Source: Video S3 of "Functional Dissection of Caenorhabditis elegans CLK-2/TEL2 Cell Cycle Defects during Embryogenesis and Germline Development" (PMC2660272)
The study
The authors use temperature-sensitive and deletion mutants of clk-2, a conserved gene implicated in DNA damage signalling, to ask what the gene does in the embryo and the germline. Embryos are followed cell by cell with 4D microscopy and lineage analysis.

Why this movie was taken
It shows early development of one embryo carrying the temperature-sensitive allele qm37, which is embryonic lethal at 25°C. Companion movies show wild type (Video S1) and the other allele, mn159 (Video S2). It is label-free Nomarski (DIC) imaging, with no fluorescent marker. Embryos were recorded at 25°C as stacks of 25 focal planes every 35 s; the interval between movie frames and the focal plane shown are not stated. Single panel; no clock or scale bar is visible in the supplied frames. The genotype is printed on the first frame; cell names (AB descendants and MS) and an arrow are added by the authors on the last. Part of a neighbouring object is visible at the right edge.

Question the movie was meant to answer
How do the early blastomeres divide, in which directions, and where do their daughters lie relative to one another?

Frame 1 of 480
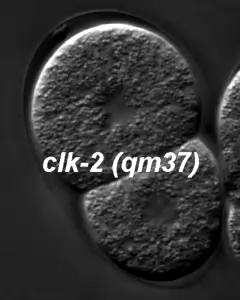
This is a two-cell *C. elegans* embryo inside its eggshell. The first division, made unequal by PAR polarity, has produced a large anterior AB cell and a smaller posterior P1 cell, meeting at an oblique, continuous boundary. I infer these identities from size. Yolk granules roughen the cytoplasm in DIC, while nuclei and spindle regions exclude them and look smooth.

In wild type, AB divides first, with its spindle initially across the long axis, giving ABa and ABp. P1 follows about two minutes later along the axis, giving EMS and P2, and EMS then produces MS and E. Timing and orientation matter because Notch signals pass by contact: P2 instructs ABp, and later MS instructs particular AB granddaughters. A misplaced cell may therefore miss its signal or receive the wrong one. The movie asks whether these divisions and contacts stay correct when CLK-2 is impaired at 25°C.

AB's central clearing is irregular and angular, suggesting that it is entering mitosis, whereas P1 retains a rounder, fainter clearing that is probably an interphase or prophase nucleus. AB thus appears to lead, as in wild type, although one focal plane cannot settle the stage. Neither cell is furrowing, and this frame shows no obvious defect in the first division.

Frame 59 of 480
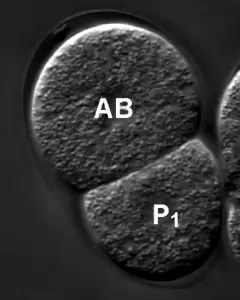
The embryo has not advanced: AB and P1 keep the same outlines and the same contact, and even individual yolk granules sit in the same places. In a living blastomere, cytoplasmic flow and spindle assembly would shift granules within one 35 s recording interval, so this is almost certainly a single time point held still for labelling. The lack of division is therefore no evidence of a cell-cycle delay or arrest in this *clk-2* mutant, and these movie frames cannot be counted as developmental time.

The authors' labels confirm the larger cell as AB and the smaller as P1, identities I had inferred from size. With the title gone, the whole AB–P1 boundary is visible and unbroken in this plane, which supports a completed first cleavage of normal asymmetry. The labels now cover much of both nuclear regions, so my tentative reading that AB leads P1 into mitosis is neither strengthened nor weakened.

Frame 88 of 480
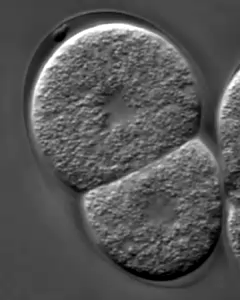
The embryo is still held at the same developmental moment. AB and P1 keep their outlines and contact, and the granules along their boundary have not moved, so this interval says nothing about how fast the *clk-2* mutant cycles.

With the labels gone, both nuclear regions can be compared again. AB's clearing is angular, with granules pressing into its edge and no crisp nuclear outline, which fits nuclear envelope breakdown or early spindle assembly. P1's is rounder and faintly mottled, probably still a nucleus. This again favours AB leading P1, but it is the same image as before, not independent evidence.

The order matters for this gene: in wild type, P1's lag comes partly from PAR-dependent partitioning of mitotic activators and partly from the ATL-1/CHK-1 replication checkpoint. Because CLK-2 is implicated in DNA damage signalling, its impairment could alter that lag, but only the coming divisions can show it. AB's spindle axis cannot yet be read.

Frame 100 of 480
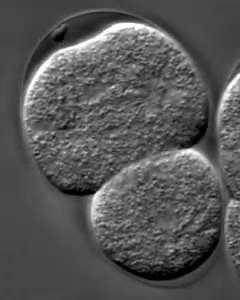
AB has now entered division ahead of P1, as in wild type; this is the first independent support for that order. Its central clearing moves off-centre to one flank and then breaks up, leaving a modest smooth zone there and only faint traces opposite. The stronger zone is probably a spindle pole or its surroundings, with the other pole less well seen. The cell meanwhile broadens roughly parallel to its border with P1, so the spindle probably lies across the embryo's long axis, the normal AB orientation.

AB's anterior surface first flattens and then indents between two lobes. This is probably early furrowing, driven by an actomyosin band that the anaphase spindle positions. No membrane yet separates the daughters, so ABa and ABp cannot be named.

P1 stays undivided but rounds up, bulging into AB and turning their straight border into a curve. Its nuclear clearing sharpens, then becomes indistinct, suggesting mitotic entry under rising cortical tension, though a focal shift could contribute. Impaired CLK-2 has not abolished the AB–P1 lag, but its length cannot be measured here.

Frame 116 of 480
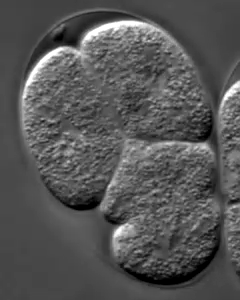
AB is completing cytokinesis while P1 begins its own, so the division order remains AB first, then P1. AB's furrow cuts inward mainly from the anterior surface. Such one-sided ingression is common in early *C. elegans* blastomeres, where the contractile ring closes eccentrically. A smooth zone now extends from the furrow toward P1, whose formerly curved border has become a corner wedged between the two AB daughters. Their separation is therefore probably nearly complete, with angular clearings in each likely marking centrosomal or re-forming nuclear regions.

P1 flattens against these daughters, then abruptly furrows on one flank, across the long axis. Its spindle must therefore lie roughly along that axis, as in wild type. The furrow is displaced posteriorly, marking out a larger future EMS and a smaller future P2, so PAR-dependent asymmetry appears intact. P1 is not yet divided, and which AB daughter will contact P2, and thus be ABp, remains unsettled.

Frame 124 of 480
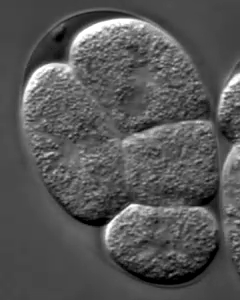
P1 has finished cytokinesis, so the embryo now has four cells. The posterior daughter is P2 and the cell wedged between it and the AB daughters is EMS. The furrow began on one flank, crossed the cell and left a complete border transverse to the long axis, confirming P1's axial division. EMS and P2 look similar in area here, so my earlier inference of a larger EMS and intact size asymmetry is not supported by this plane.

The AB daughters meanwhile skew: one shifts posteriorly along EMS until its tip reaches P2's shoulder, while the other moves anteriorly and tilts its border with EMS. This produces the wild-type rhombus, probably through spindle skewing and eggshell confinement. The cell touching P2 is therefore probably ABp, placed to receive P2's APX-1 Notch signal, and the other ABa. ABa's smooth, rounded clearing suggests a re-forming nucleus. Early arrangement thus survives in this *clk-2* mutant; whether signalling works is not visible.

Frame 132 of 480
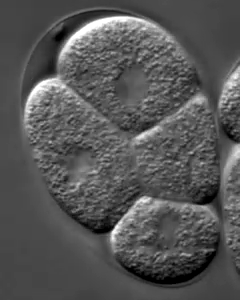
The four-cell embryo is settling into its rhombus between divisions, as the cells slide into place and their nuclei re-form. ABp shifts posteriorly, drawing back from the anterior end and pressing further along P2's shoulder, while ABa takes over the anterior pole. EMS sends a pointed edge anteriorly along the ventral shell, so its border with ABa steepens and its profile changes from nearly square to wedge-shaped. Relaxation after spindle skewing, cortical tension, adhesion and shell confinement probably drive this together. The broader ABp–P2 contact, alongside ABa's lack of contact with P2 in this plane, strengthens the ABp assignment and fits normal Notch geometry.

The ABa–ABp border becomes straight and crisp, as expected of fully separated sisters. ABa's clearing enlarges and centres, and P2's becomes a compact oval, probably interphase nuclei. EMS shows no clear nucleus, perhaps because it lies outside this plane. No cell is furrowing, so the next-cycle timing in this *clk-2* mutant remains open.

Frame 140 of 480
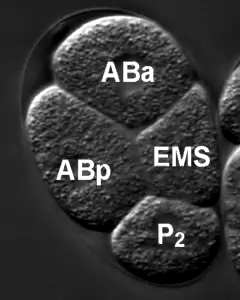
The four-cell embryo finishes settling into its rhombus, and the authors' labels confirm ABa, ABp, EMS and P2 as I had inferred. ABp retracts slightly further from the anterior, ABa sits more squarely over that pole, and EMS pushes its pointed edge further along the ventral shell. These slower, smaller shifts suggest that cortical tension, adhesion and shell confinement are nearing balance.

P2 keeps broad borders with both ABp and EMS. In wild type it signals to ABp through APX-1/Notch, and to EMS through MOM-2/Wnt and MES-1/SRC-1, which orient EMS division and specify E. The contacts these signals need are thus present in this *clk-2* mutant, though signalling itself is not visible.

ABa's clearing enlarges and becomes angular, perhaps from nuclear growth or approaching mitosis, though a focal shift is possible. Later in the interval, outlines and granules stay fixed while labels appear, so the image is probably held again and offers no evidence of cell-cycle delay.

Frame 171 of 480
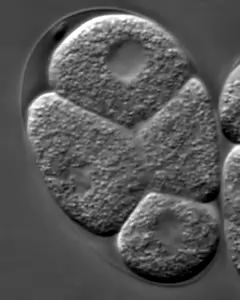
The four-cell embryo has resumed developing after the held image and is moving through interphase, probably toward the next mitosis. ABa's nucleus is now a large, smooth clearing with a sharper edge, which has moved toward the anterior pole, away from the ABp and EMS borders. This fits nuclear growth and probably microtubule-driven positioning, though part of the change could come from focus. Its edge is slightly pointed posteriorly, perhaps beside a centrosome, but no spindle is visible.

P2 keeps a smaller, fainter oval nuclear clearing and rounds up slightly, while ABp bulges a little further along P2's flank and EMS's tip creeps further anteriorly. ABp shows only a patchy clearing and EMS none, so their stages cannot be read.

The ABp–EMS border is indistinct, probably because it is tilted or poorly contrasted by DIC, not because the cells have fused. No cell is furrowing, and P2 still touches both ABp and EMS, so this *clk-2* mutant keeps its signalling geometry.

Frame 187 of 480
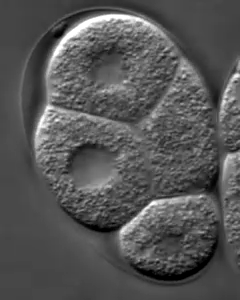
The four cells remain between divisions, probably in late interphase or early prophase, while their contacts readjust. ABp's nucleus, previously only a patchy clearing, becomes a large, smooth, sharply bounded one. Its appearance is fast, so it probably moved into the focal plane rather than growing there. ABa's nucleus meanwhile shifts back from the anterior pole toward the cell centre; its smaller, vaguer profile could reflect leaving focus or approaching envelope breakdown. P2's clearing moves posteriorly and fades, with the same ambiguity.

ABp's shell-facing shoulder recedes as ABa spreads posteriorly, so their border swings toward transverse and the outer notch between them becomes shallower. EMS creeps further anteriorly along the ventral shell as ABa rounds against it. Cortical tension and adhesion within the shell probably drive this, though slight embryo rotation could contribute.

P2 still touches ABp and EMS. No furrow or spindle is visible, so division order in this *clk-2* mutant remains open.

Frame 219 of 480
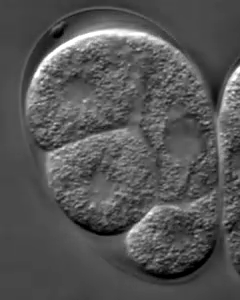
ABa and ABp are probably entering mitosis while EMS is still preparing for it, so the AB cells again seem to lead. ABp's large, sharply edged nucleus shrinks steadily to a small, irregular clearing with granules crowding in, and ABa's becomes similarly small and ragged, which fits envelope breakdown and spindle assembly. In wild type these spindles lie roughly left–right, so a side view like this could see them end-on and miss the furrow. Drift out of focus remains possible.

The ABa–ABp border slowly swings to transverse and EMS spreads anteriorly beside ABa. Then, late and abruptly, EMS's large nucleus appears, space opens at the anterior shell and the borders shift together. That suggests a changed focal plane or embryo rotation, perhaps added to real cell rearrangement, and supports my guess that the EMS nucleus lay outside the plane. A smooth patch caps it anteriorly, possibly a centrosome on an anterior–posterior axis. P2 still touches EMS and ABp, and no furrow is visible.

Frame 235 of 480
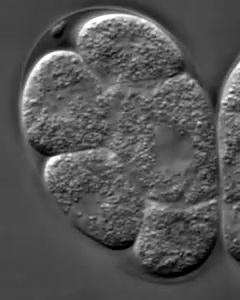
ABa is dividing while EMS remains undivided, so the AB cells lead the next round too. A lobe pushes up at the anterior pole beside ABa, rapidly at first, then broadens into a rounded cell as the cleft between them deepens. This is probably one ABa daughter. In wild type, the left–right AB spindles skew as they elongate, carrying ABal anteriorly, so the lobe may be ABal rising into this plane, although handedness cannot be read here. The remaining lobe keeps a smooth zone stretching toward the cleft, perhaps spindle remnant or re-forming nucleus.

ABp's clearing becomes ragged and spreads toward its outer surface, consistent with mitosis, but no furrow crosses it; a sister could lie at another depth.

EMS's round nucleus turns angular and loses its crisp edge, suggesting that envelope breakdown is starting. Its spindle axis is not yet visible. P2 broadens against EMS and its clearing fades, leaving its stage uncertain, but it still touches EMS, the contact needed to orient EMS division.

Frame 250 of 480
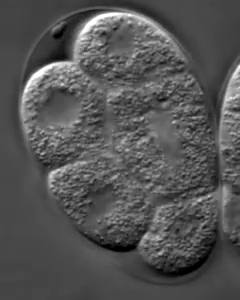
The AB descendants are leaving mitosis as EMS builds its spindle, so the AB-first order holds. In the ABa daughter beside ABp, the smooth zone that reached obliquely toward the cleft draws together, then quickly rounds into a large, sharply edged nucleus, supporting my guess of a spindle remnant or re-forming nucleus. Its anterior sister gains a smaller nuclear clearing, and the cleft between them persists, so ABa's division is probably complete. ABp's ragged clearing gathers deeper in the cell, suggesting that it too now shows a daughter nucleus, with the sister at another depth.

EMS's clearing stretches from a rounded area into a narrow band running roughly from the ABa daughters toward P2. This is probably a spindle near the anterior–posterior axis, the orientation that P2's Wnt and SRC-1 signals promote in wild type. EMS has no furrow yet, so its orientation could still change. P2 rounds up but keeps touching EMS; it is undivided, and its faint clearing leaves its stage uncertain.

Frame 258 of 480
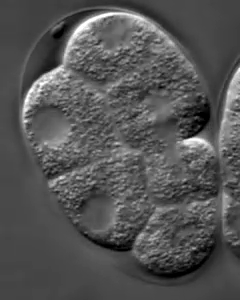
EMS has entered cytokinesis, and its furrow confirms the spindle axis I could only infer before. Its smooth spindle zone stays aligned toward P2, then a notch opens on the ventral surface and cuts rapidly inward, across that axis. The cell is therefore partitioning a future MS next to the ABa daughters and a future E against P2. The posterior portion looks smaller, as E usually is, but one plane cannot establish volume. The furrow is one-sided, like AB's and P1's, and a smooth zone still runs past its tip, so division is incomplete. P2's polarising cue to EMS probably works well enough to orient this spindle despite impaired CLK-2; E fate is not shown.

The visible ABp daughter's nucleus rounds into a sharp disc, supporting mitotic exit. The ABa daughters flatten together, making their cleft shallower, while their nuclei shift outward, probably with their centrosomes. P2 remains undivided, so it lags EMS, as in wild type.

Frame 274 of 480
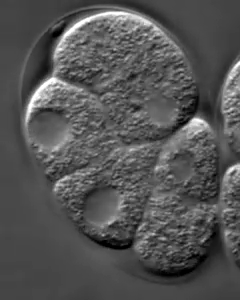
EMS has completed cytokinesis and its daughters are re-entering interphase. The ventral furrow quickly closes into a continuous border separating MS, beside the ABa daughters, from E, against P2. In MS, a nucleus re-forms and rounds up near the new border; the smooth zone on its anterior side, probably the spindle-pole region, fills with granules as mitotic microtubules disassemble. E's smaller nucleus becomes distinct later, although focus could explain both the lag and the size. The axial division is thus complete, and MS lies where it could later signal to AB granddaughters.

E then lengthens and its ventral tip slides anteriorly along MS, tilting their border, probably through cortical relaxation and shell confinement. P2 keeps about the same outline but loses its nuclear clearing, which suggests mitotic entry, although focus could contribute. Its border with E becomes hard to see over part of its length, probably because it tilts in depth, so the two can look like one long cell; P2 has no definite furrow. The visible ABp daughter keeps a large interphase nucleus, while the anterior ABa daughter's nucleus fades, probably by leaving focus.

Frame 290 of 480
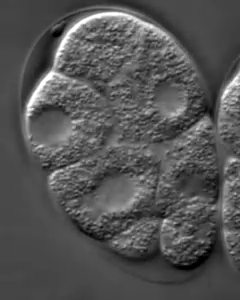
P2 has entered cytokinesis after EMS, so the AB–EMS–P2 order holds in this *clk-2* mutant. P2 first flattens and broadens across the posterior pole. A notch then opens on its posterior surface and quickly deepens into a cleft almost reaching the E–ABp junction. The furrow runs roughly along the embryo's axis, so the spindle was probably near dorsoventral, matching the broadening that preceded it.

The ventral daughter against E is probably P3, and the dorsal one beside ABp's daughter probably C, as in wild type, where reversed P2 polarity keeps the germline cell beside E. The presumed C looks smaller here, although C is normally larger; it may extend outside this plane, so size asymmetry is unresolved.

The visible ABp daughter's nucleus moves inward and becomes spindle-shaped with a ragged edge, suggesting prophase with centrosomes at its tips. The visible ABa daughter's nucleus enlarges slightly. MS and E keep nuclear clearings, while E's tip slides further anteriorly along MS.

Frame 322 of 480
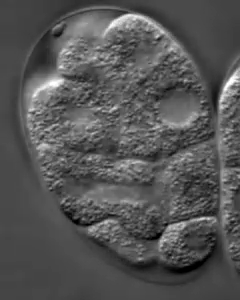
The AB descendants lead the next round of mitosis while MS stays in interphase, so lineage-specific timing persists in this *clk-2* mutant. In the visible ABp daughter, the spindle-shaped nucleus flattens into a long, granule-free band, which marks a spindle probably reaching anaphase and supports my prophase reading. The band runs from the dorsal side toward E, closer to transverse than to the embryo's long axis. This tilt looks normal: in the companion wild-type movie the same cell divides on a similarly steep axis, about 65–70° from the long axis, although its daughters are named anterior and posterior. In the visible ABa daughter, the nucleus moves inward, shrinks and turns ragged, suggesting envelope breakdown slightly later.

P2's daughters are now separate. P3 rounds up with a nuclear outline, and C extends anteriorly along ABp's daughter.

Late and abruptly, anterior clefts appear, E's nucleus vanishes and MS's enlarges. Such simultaneous changes suggest a focal shift or embryo rotation, so the clefts cannot be called furrows.

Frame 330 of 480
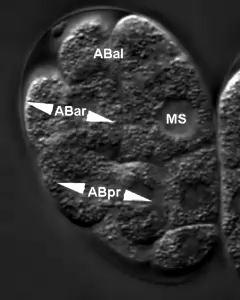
The AB granddaughters are now dividing, and ABar and ABpr do so along nearly parallel axes, shown by the authors' paired arrowheads, which differ by only about 3° in this plane. In the companion wild-type movie the same two axes lie about 74° apart. ABpr is steeply tilted in both embryos, so ABar is the cell whose division has turned: its inner end points posteriorly instead of anteriorly. In wild type, Wnt signalling sets ABar's spindle perpendicular to the other three AB spindles (PMC11030239), with C a source of the cue. Loss of that cue, of ABar's response to it, or of spindle rotation itself could explain the defect. ABpr lies between ABar and C here, but it does so in this view of wild type too, so this is no evidence that ABar has lost contact with C.

ABpr's spindle band breaks up and a rounded clearing appears in its inner half while a notch marks its C-facing side, suggesting telophase. ABar's clearing is only suggestive of mitosis. The anterior cleft quickly deepens between two lobes sharing the ABal label, so that cleft was probably a furrow after all. MS stays in interphase beside AB-derived cells, but misplaced ABar daughters could alter which receive its Notch signal. The later image is held for labelling.

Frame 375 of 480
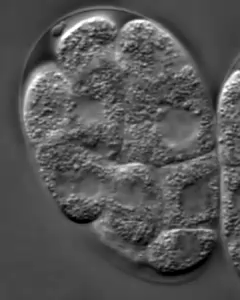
ABpr is leaving mitosis, as nuclei appear to re-form at both ends of its division. Where its spindle band had broken up, there are now two rounded, granule-free clearings, one in the outer half and one in the inner half. They lie along the axis the authors marked, supporting my telophase reading. A smooth zone still joins them and no continuous membrane is resolved, so cytokinesis cannot be called complete.

With its label gone, ABar shows a smooth clearing in its inner half, while its outer lobe has swelled anteriorly. This fits division along the marked axis, but a matching outer nucleus is not visible, so the image adds little independent proof of misorientation. ABpr still lies between ABar and C in this plane, as it does in wild type, so the view cannot tell whether ABar touches C at another depth.

The two ABal lobes round apart across a sharper cleft, supporting cytokinesis. MS's nucleus enlarges slightly and E's becomes larger and more angular, perhaps approaching mitosis, though focus may contribute. MS and E remain undivided, so AB descendants still lead in this *clk-2* mutant.

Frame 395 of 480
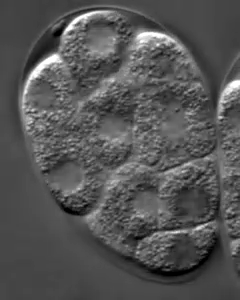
The AB granddaughters finish dividing and return to interphase as MS enters mitosis. ABar's inner clearing first rounds into a sharply bounded nucleus, then a fainter matching one appears in its outer lobe. The line joining them lies within about 15° of the authors' marked axis and of the line joining ABpr's two nuclei, and a pale boundary zone separates them, giving the independent support for a near-parallel ABar division that was missing earlier. The cause, perhaps a failed Wnt cue or response, is still not visible.

ABpr's clearings also become rounded nuclei, and a cleft extends between them, so its cytokinesis is probably complete or nearly so. The ABal daughter nearer ABar's outer daughter quickly gains a large nucleus; its sister's is only faint.

MS's nucleus stays round at first, then loses its edge and becomes a smooth zone elongated roughly anterior–posterior, suggesting envelope breakdown and spindle assembly. E keeps a bounded nucleus, so MS leads E, as in wild type. ABar's inner daughter and one ABal daughter border MS, leaving them placed for Notch contact, although their fates cannot be read here.

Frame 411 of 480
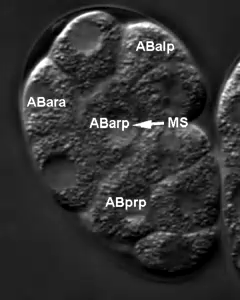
MS is dividing, and the labels show that its AB neighbours are probably rearranged. MS's smooth spindle zone shifts anteriorly and breaks up. A notch then opens on its ventral surface and rapidly deepens, rounding up an anterior and a posterior daughter, each with an irregular clearing that is probably a spindle pole or re-forming nucleus. This matches the spindle axis seen earlier, but no border is resolved across to ABarp, so cytokinesis may be unfinished.

ABar's inner daughter is ABarp, and the authors' arrow points to it from MS. ABara lies on the far side of ABarp, without MS contact in this plane. In wild type, MS touches ABalp and ABara and induces both to make pharynx through GLP-1/Notch. ABar's misoriented division has therefore probably put ABarp in ABara's place, so ABarp may receive the signal instead. ABalp keeps its contact.

E's nucleus flattens and blurs, suggesting mitotic entry after MS, though focus may contribute. The final image is held for labelling.

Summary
The embryo builds its body plan by timed, oriented divisions that bring signalling cells into contact. Each new image lasts about four frames, and images are held for labels (frames 1–91, 136–170, 326–374 and from 407). In this *clk-2(qm37)* embryo, AB divides before P1 (96–124), and skewing gives a normal four-cell rhombus, with P2 touching ABp and EMS (124–219). ABa then divides (219–250), EMS splits along the anterior–posterior axis into MS and E (250–274), and P2 divides into probable P3 and C (282–290). The AB granddaughters divide next (318–395). ABar and ABpr do so along axes only about 3° apart, against about 74° in the wild-type movie, where Wnt signalling turns ABar's spindle. MS furrows last (403–411), beside ABarp rather than ABara. Counted in new images, the AB and ABa cycles match wild type (23 and 25 in both), and P1 follows AB by four against five. If each image is one 35 s recording, an AB cycle takes about 13 min. Early polarity, order and pace therefore survive, while a later spindle orientation and the contacts that depend on it fail.

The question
The movie answers this well in one plane. Division order is clear: AB, P1, AB daughters, EMS, P2, AB granddaughters, MS, as in wild type. Directions are clear for AB (96–124), P1 (116–124), EMS (250–274) and P2 (282–290). ABar's near-parallel division rests on the authors' markings (330) and paired nuclei (387–395). ABpr's steep tilt is similar in wild type, so ABar is the cell that is turned. Daughter positions look normal at four cells (124–140), but at frame 411 MS borders ABarp and ABalp, while ABara lies beyond ABarp. In the wild-type movie MS points to ABara; in the *mn159* movie it points to ABarp, as here. ABp's division and full contacts are hidden by depth. One embryo per genotype cannot establish frequency, and nothing here reports cause.

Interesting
1. ABar may miss C's orienting Wnt cue, or receive it and fail to turn its spindle. The planar view cannot choose: ABpr lies between ABar and C in both this embryo and wild type. I am quite unsure. Membrane-labelled 3D imaging, or placing isolated ABar against wild-type or mutant C, would separate these.

2. EMS orients normally (250–274) while ABar does not. EMS is oriented by partly redundant Wnt and MES-1/SRC-1 pathways, whereas Wnt appears predominant in ABar (PMC11030239), so a weakened Wnt response would show first in ABar. That CLK-2 affects Wnt at all is a guess. Combining *qm37* with *mes-1* or *src-1* loss and scoring EMS spindles would test for hidden Wnt weakness.

3. ABarp occupies ABara's place beside MS (411). Embryos lacking CED-10/Rac make the same swap, and there MS fails to induce ABara and instead induces an ABalp-like fate in ABarp (PMC2814829). The contact change is fairly secure; the fate change is untested in this embryo. A Notch-target reporter, pharyngeal markers and lineage tracing, with temperature shifts around ABar division, would test it.

